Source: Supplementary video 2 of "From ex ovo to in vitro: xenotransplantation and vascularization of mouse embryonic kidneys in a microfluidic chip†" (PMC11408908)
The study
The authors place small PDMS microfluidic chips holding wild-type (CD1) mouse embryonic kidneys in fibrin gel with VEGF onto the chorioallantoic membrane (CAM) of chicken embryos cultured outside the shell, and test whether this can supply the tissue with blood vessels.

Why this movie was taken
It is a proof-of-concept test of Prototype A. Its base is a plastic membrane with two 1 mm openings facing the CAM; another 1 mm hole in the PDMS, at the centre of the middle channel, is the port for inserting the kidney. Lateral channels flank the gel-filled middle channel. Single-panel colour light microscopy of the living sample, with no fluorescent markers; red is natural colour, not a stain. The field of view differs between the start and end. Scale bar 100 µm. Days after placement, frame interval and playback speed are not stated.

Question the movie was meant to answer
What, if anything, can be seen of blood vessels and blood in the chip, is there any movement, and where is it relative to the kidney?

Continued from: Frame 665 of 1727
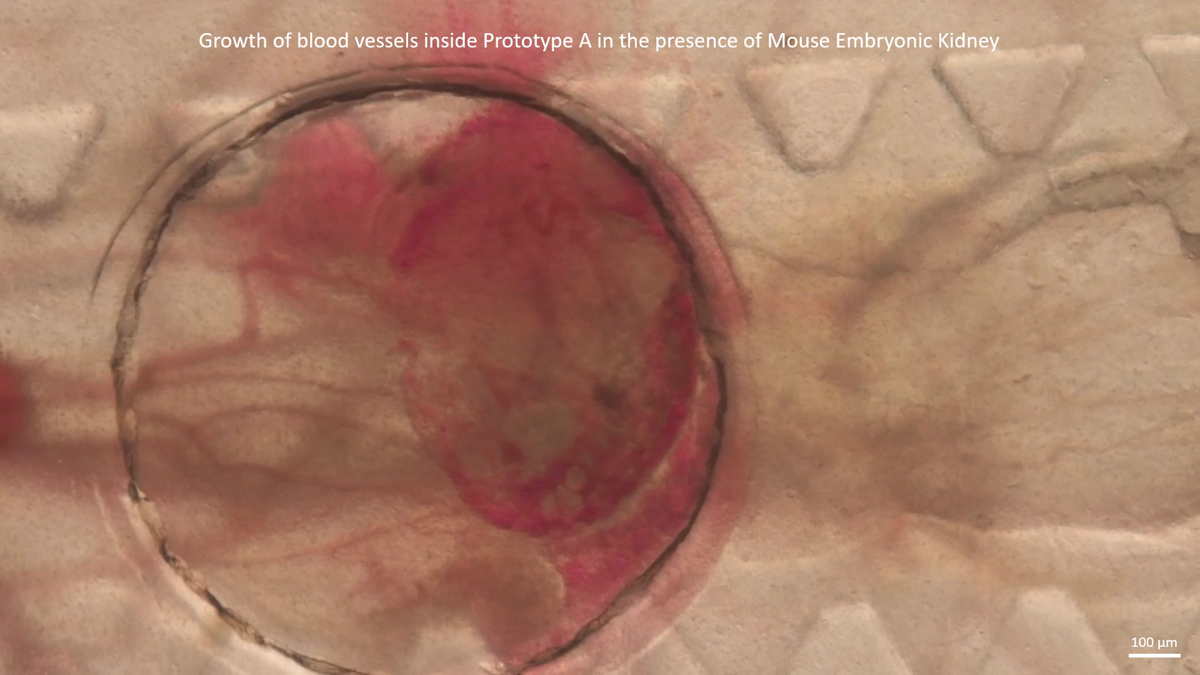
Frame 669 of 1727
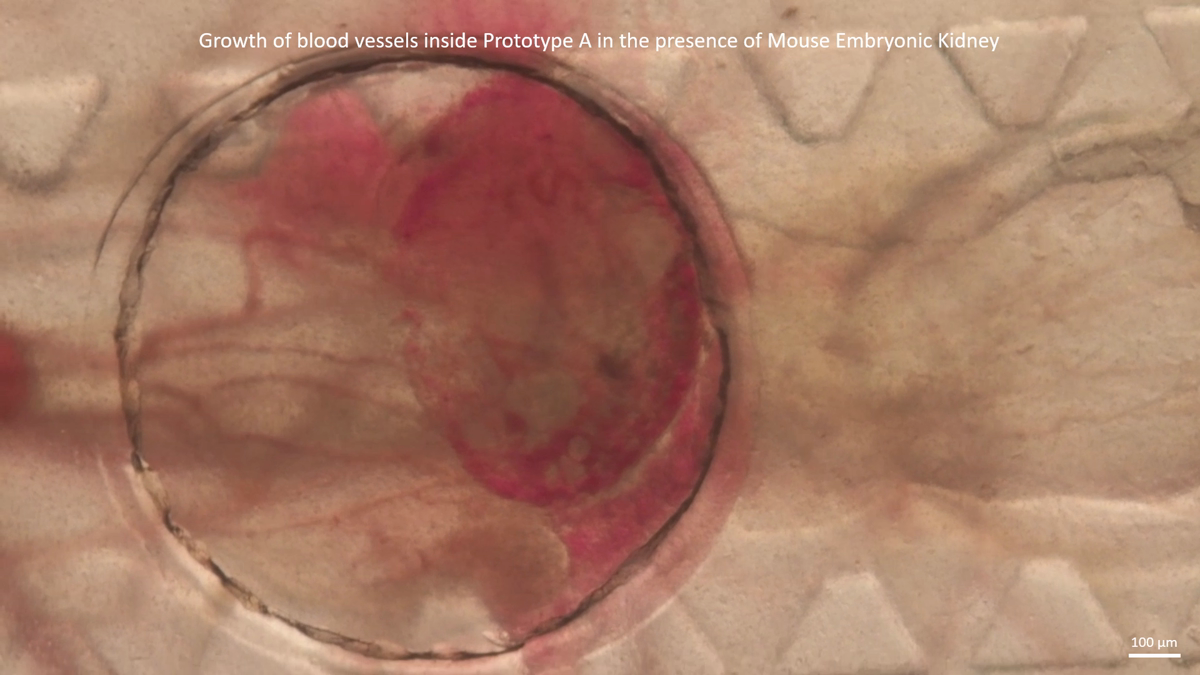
The chick blood shows no redistribution over these four frames. The kidney's dark spot, the winding line in its upper part, the marked capillary and the posts all move together by about 55 µm across the channel and 10 µm along it. This continues the last move at a fairly steady pace, as expected of a dish being repositioned, and the kidney neither contracts nor slides against the rim.

The move brings the far side of the port into view. The blood outside the kidney follows the rim down past the brown mass, and a faint patch now shows just beyond the rim, apparently in the gap between two posts. With the fan on the opposite side, this suggests that blood has reached the post rows on both sides of the middle channel. Sprouts or leakage through gel-filled gaps could both produce that pattern, and blood in the CAM underneath is not excluded. No erythrocytes are resolved moving.

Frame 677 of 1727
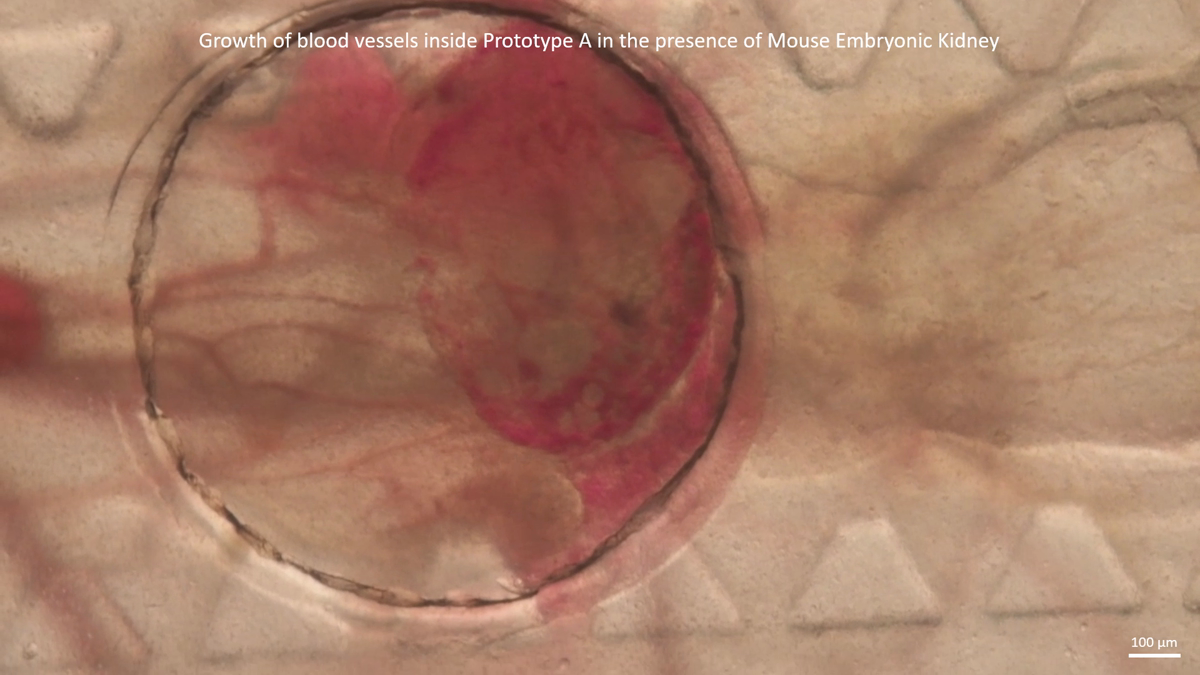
The chick blood keeps its pattern while dish, chip and tissue continue the same glide. The kidney's dark spot, the port rim and the posts move together, about 100 µm across the channel and 20–25 µm along it, at a nearly even pace. The deep trunks keep step too, so the CAM is not sliding beneath the chip, which again favours an operator moving the dish over an embryo twitch.

The move exposes more of a broad, blurred trunk outside the port, running obliquely across the line of the posts. Because the PDMS does not shape its course, it probably lies in the CAM below, unlike the post-bounded blood near the kidney.

The marked branch keeps a junction at each end and looks roughly 20–25 µm wide. That is wide for a capillary, which usually passes erythrocytes nearly in single file, so it may be a small arteriole or venule, or a capillary broadened by blur. No erythrocytes are resolved moving through it.

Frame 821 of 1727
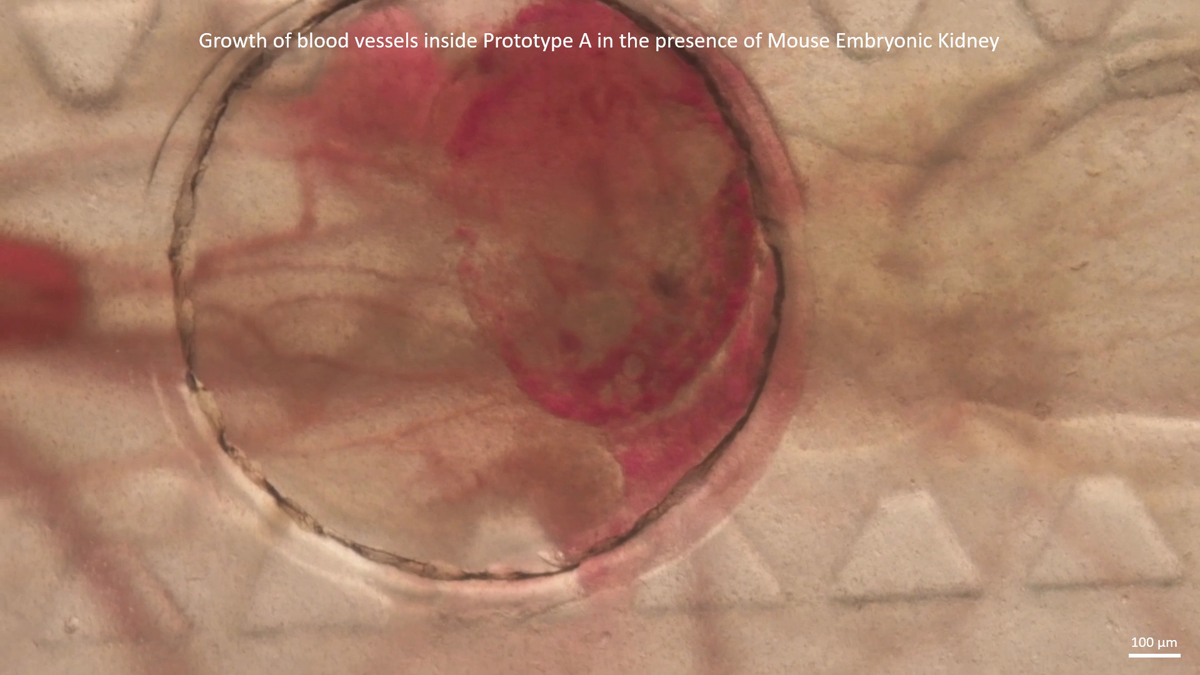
The long hold shows chick blood entering and leaving the port. From the foot of the marked capillary, blood runs along the joining strand toward the rim, away from the kidney, at about 15–20 µm per movie frame; two strands below it run the same way at about 7–8. A lower strand carries blood the other way, toward the kidney and the brown mass, at nearly 30, and a small perfused loop lies at the brown mass's edge. This fits one fast feeding vessel and several slower draining ones, though their connection is not traced. Moving blood also shows in fine strands beyond the rim on the far side of the kidney, and still in the winding line within its upper outline. The bulk of the marginal blood shows no clear movement.

Chip and tissue move about 60 µm across the channel early and about 80 µm along it late, which suits dish repositioning. The last step exposes more of a blood-dense body in line with the middle channel, away from the kidney, roughly 170–190 µm wide and ending bluntly. It could be a large CAM vessel turning out of focus, or pooled blood.

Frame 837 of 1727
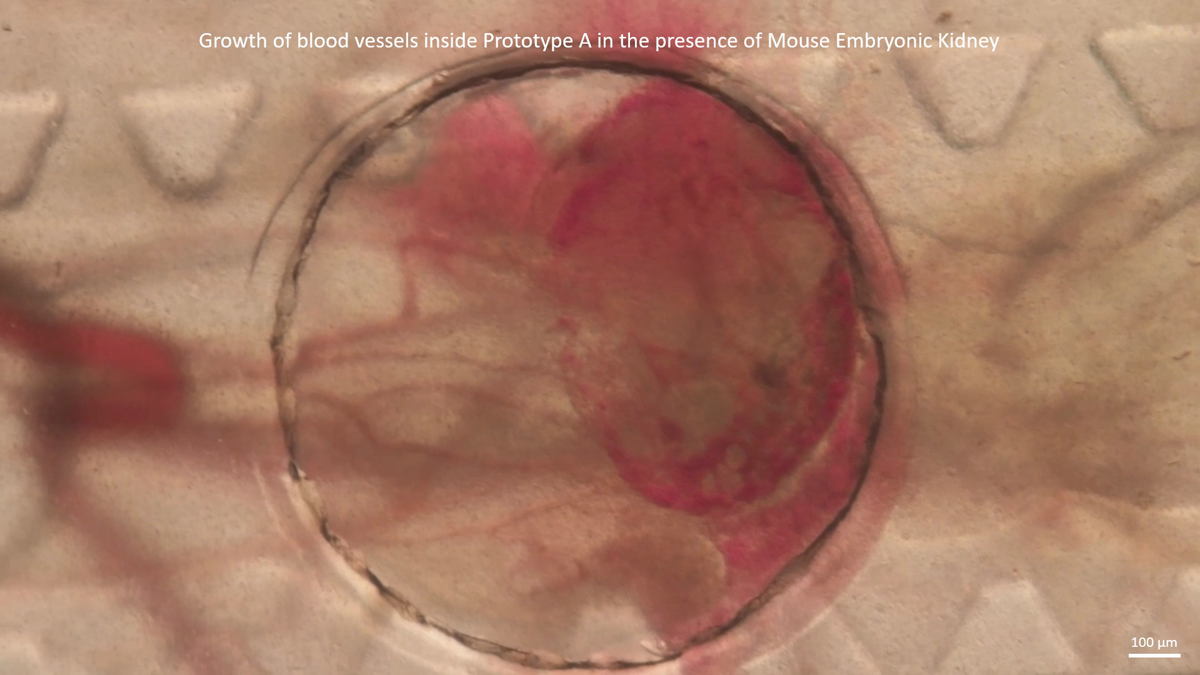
The chick blood keeps its distribution while the whole preparation makes its largest shared move yet, about 200 µm along and 175 µm across the channel, without a pause. The kidney's dark spot, the port rim and the blood-dense body move by nearly the same amount, so the kidney neither contracts nor slides. A smooth glide this long again points to an operator moving the dish.

The move shows where the blood-dense body leads. It continues away from the port and meets or overlaps a dark, blurred trunk that runs obliquely past the posts. The overlap is darker, as expected if two blood layers absorb light one above the other, though a true junction could look similar. If they join, the body could be a stump or downward bend of a large CAM vessel; pooled blood in the channel remains possible.

The strands between it and the port are still blurred, so neither continuity nor moving erythrocytes can be established.

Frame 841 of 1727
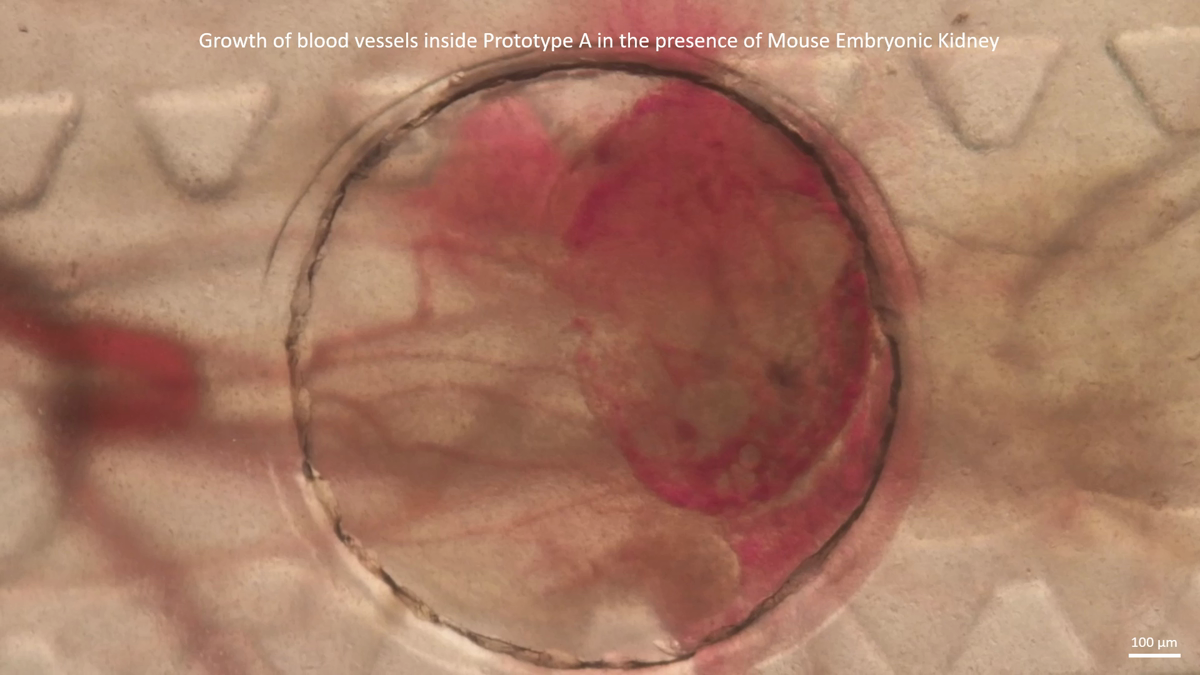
The chick blood shows no redistribution; chip, kidney and vessels simply continue the same glide, about 25–30 µm along the channel and almost none across it. The kidney's dark spot, the posts, the port rim and the blunt blood-dense body all shift by about the same amount, so nothing contracts, fills or slides. The across-channel part of the move has essentially stopped, as expected near the end of a dish repositioning.

The blood-dense body keeps its form: two haemoglobin-rich limbs meet at its rounded end, with a browner zone between them further from the port. It could therefore be a vessel bending back on itself, though a single pool crossed by the dark trunk would look similar. Faint strands leave that end and reach the rim roughly in line with strands inside the port. This modestly supports a link between the body and the network near the kidney, but blur hides any continuous lumen and no erythrocytes are resolved moving.

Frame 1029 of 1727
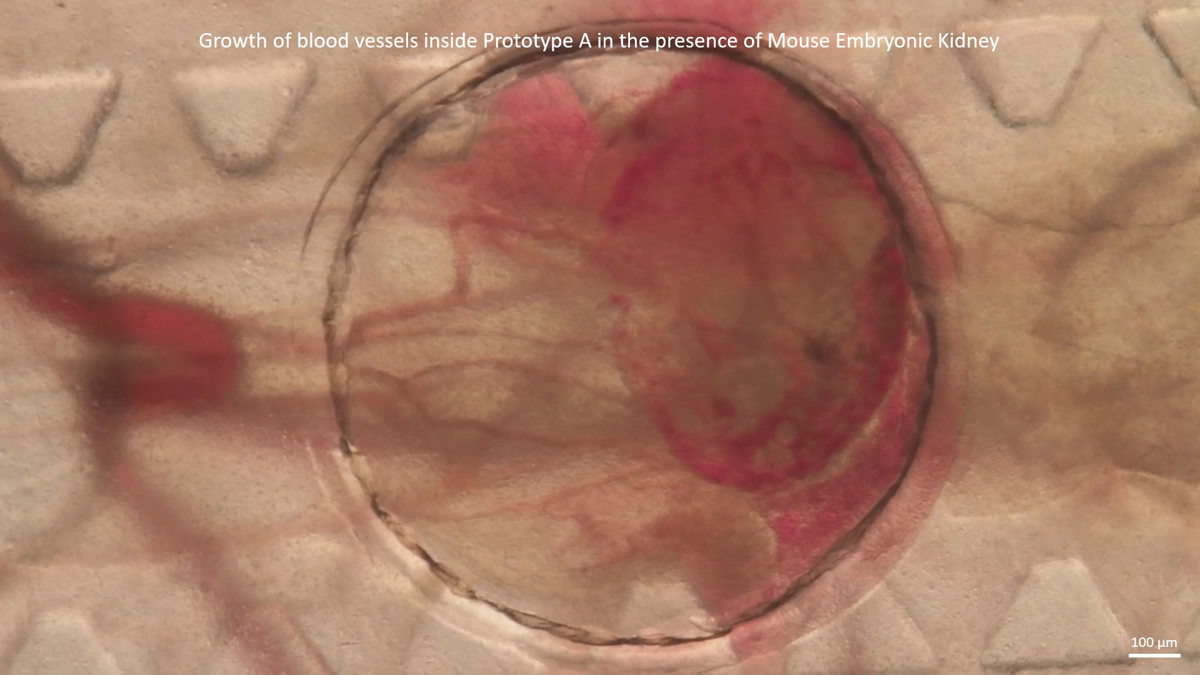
Chick blood keeps circulating around and within the kidney's outline through a long, unsteady hold. The upper strand joined by the marked capillary, and two strands below, carry blood away from the kidney at about 7–10 µm per movie frame; the strand from the capillary's foot does so at almost 20, while the lower strand runs toward the kidney at nearly 30. Fine strands between the rim and the blood-dense body are also perfused, so flow continues outside the port. The winding line in the upper kidney keeps its slow movement, about 3 µm per frame. The patch and the dense kidney margin show no clear flow, and may be stagnant.

Kidney, port rim, posts and blood-dense body first travel about 110 µm along the channel and 50 µm across it, then wobble by 10–20 µm and settle back about 40 µm. Such rocking could come from the embryo or a hand on the dish.

The body's upper limb runs without a visible break into an oblique trunk, and its lower limb meets the trunk descending past the opposite posts, so a CAM vessel making a hairpin bend seems likelier than a pool. Neither width nor haemoglobin density visibly pulses.

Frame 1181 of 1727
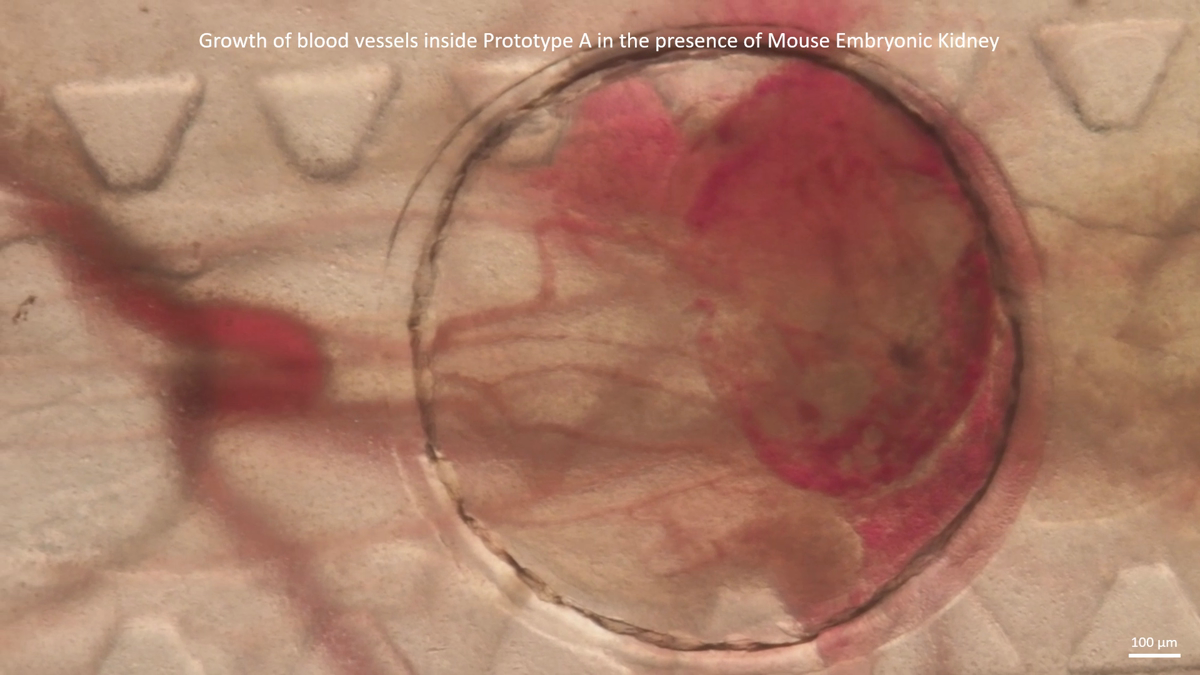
The chick blood goes on circulating while tissue and chip rock by up to about 20 µm along the channel and drift. Before the final glide, strands near the kidney still carry blood away at about 7–9 µm per movie frame, the strand from the marked capillary does so at about 16, the lower strand brings it in at almost 30, and the winding line in the upper kidney moves at about 3. These directions have not reversed, so the pressure driving them is set by the circulation, not by the rocking. The late glide ends about 165 µm along and only 10 µm across the channel; kidney, rim and blood-dense body move nearly equally, which suits dish repositioning.

The move exposes more of the oblique trunk joined to the body's upper limb. Its haemoglobin can be followed to the post row, further favouring a large CAM vessel over a pool. A duller, blurred trunk lies alongside it, perhaps a deeper vessel. From near the lower limb, a broad, faint band passes the port rim without bending and heads toward the kidney. Its straight course fits CAM beneath the chip, and no flow can be resolved in the band itself.

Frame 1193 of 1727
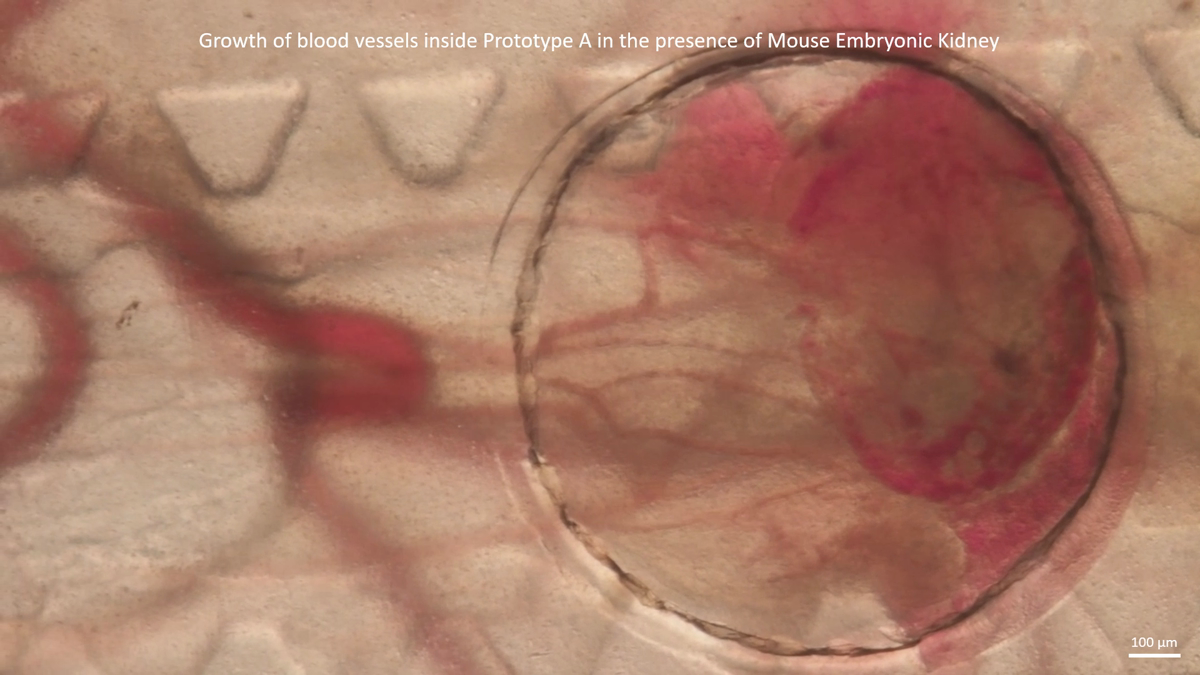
The chick blood keeps its distribution around the kidney while tissue and chip glide together about 200 µm along the channel and only about 10 µm across it, slowing at the end. The kidney's dark spot, port rim and blood-dense body keep their spacing, so this is again dish repositioning rather than contraction or filling.

The glide uncovers a smoothly curved, blood-filled band roughly 90–95 µm wide, about 800 µm beyond the port rim on the side away from the kidney. Its steady width and smooth course suggest a looping CAM vessel, supporting large vessels here rather than one pool. Its curve looks tighter than the edge of a 1 mm opening, but blood collected along some other chip edge is not excluded.

The oblique trunk's haemoglobin dims at a post's edge before reappearing over the post, perhaps through optical distortion by the PDMS. The glide is too quick to follow erythrocytes.

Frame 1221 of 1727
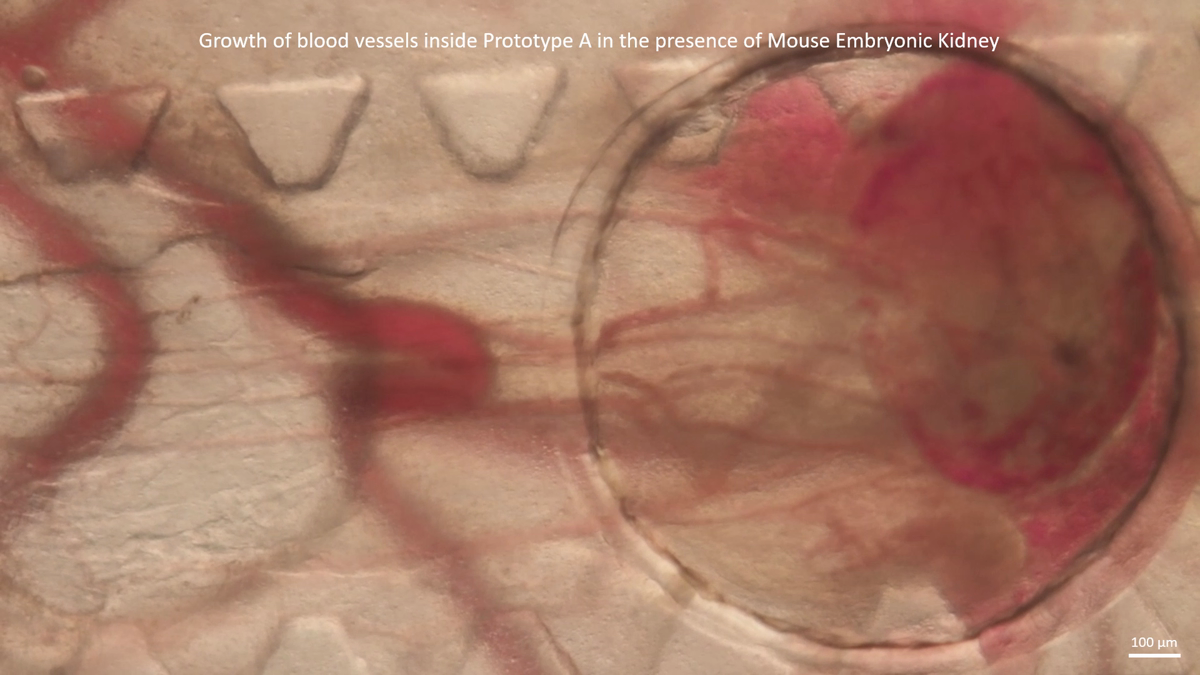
The chick blood keeps its distribution, but a late change of focus reveals finer vessels between the large CAM trunks and the kidney's port. Several thin, blood-tinted strands now appear along the middle channel, nearly parallel, crossing the curved band and the pale tissue beside it. They sharpen within a few frames, far too fast for sprouting, so they were already there.

Post edges sharpen with the strands while the kidney's margin softens. These strands therefore probably lie near the posts' depth, perhaps inside the gel as sprouts aligned with the channel, whereas the blurred trunks remain deeper. Strands beside the blunt body can also be followed more clearly to the port rim, strengthening a link with the network inside, although some fine lines could be membrane folds.

The curved band now shows both limbs running on, supporting a bending vessel over pooled blood. Kidney and chip together glide about 120 µm along the channel, mostly early; no erythrocytes are resolved moving.

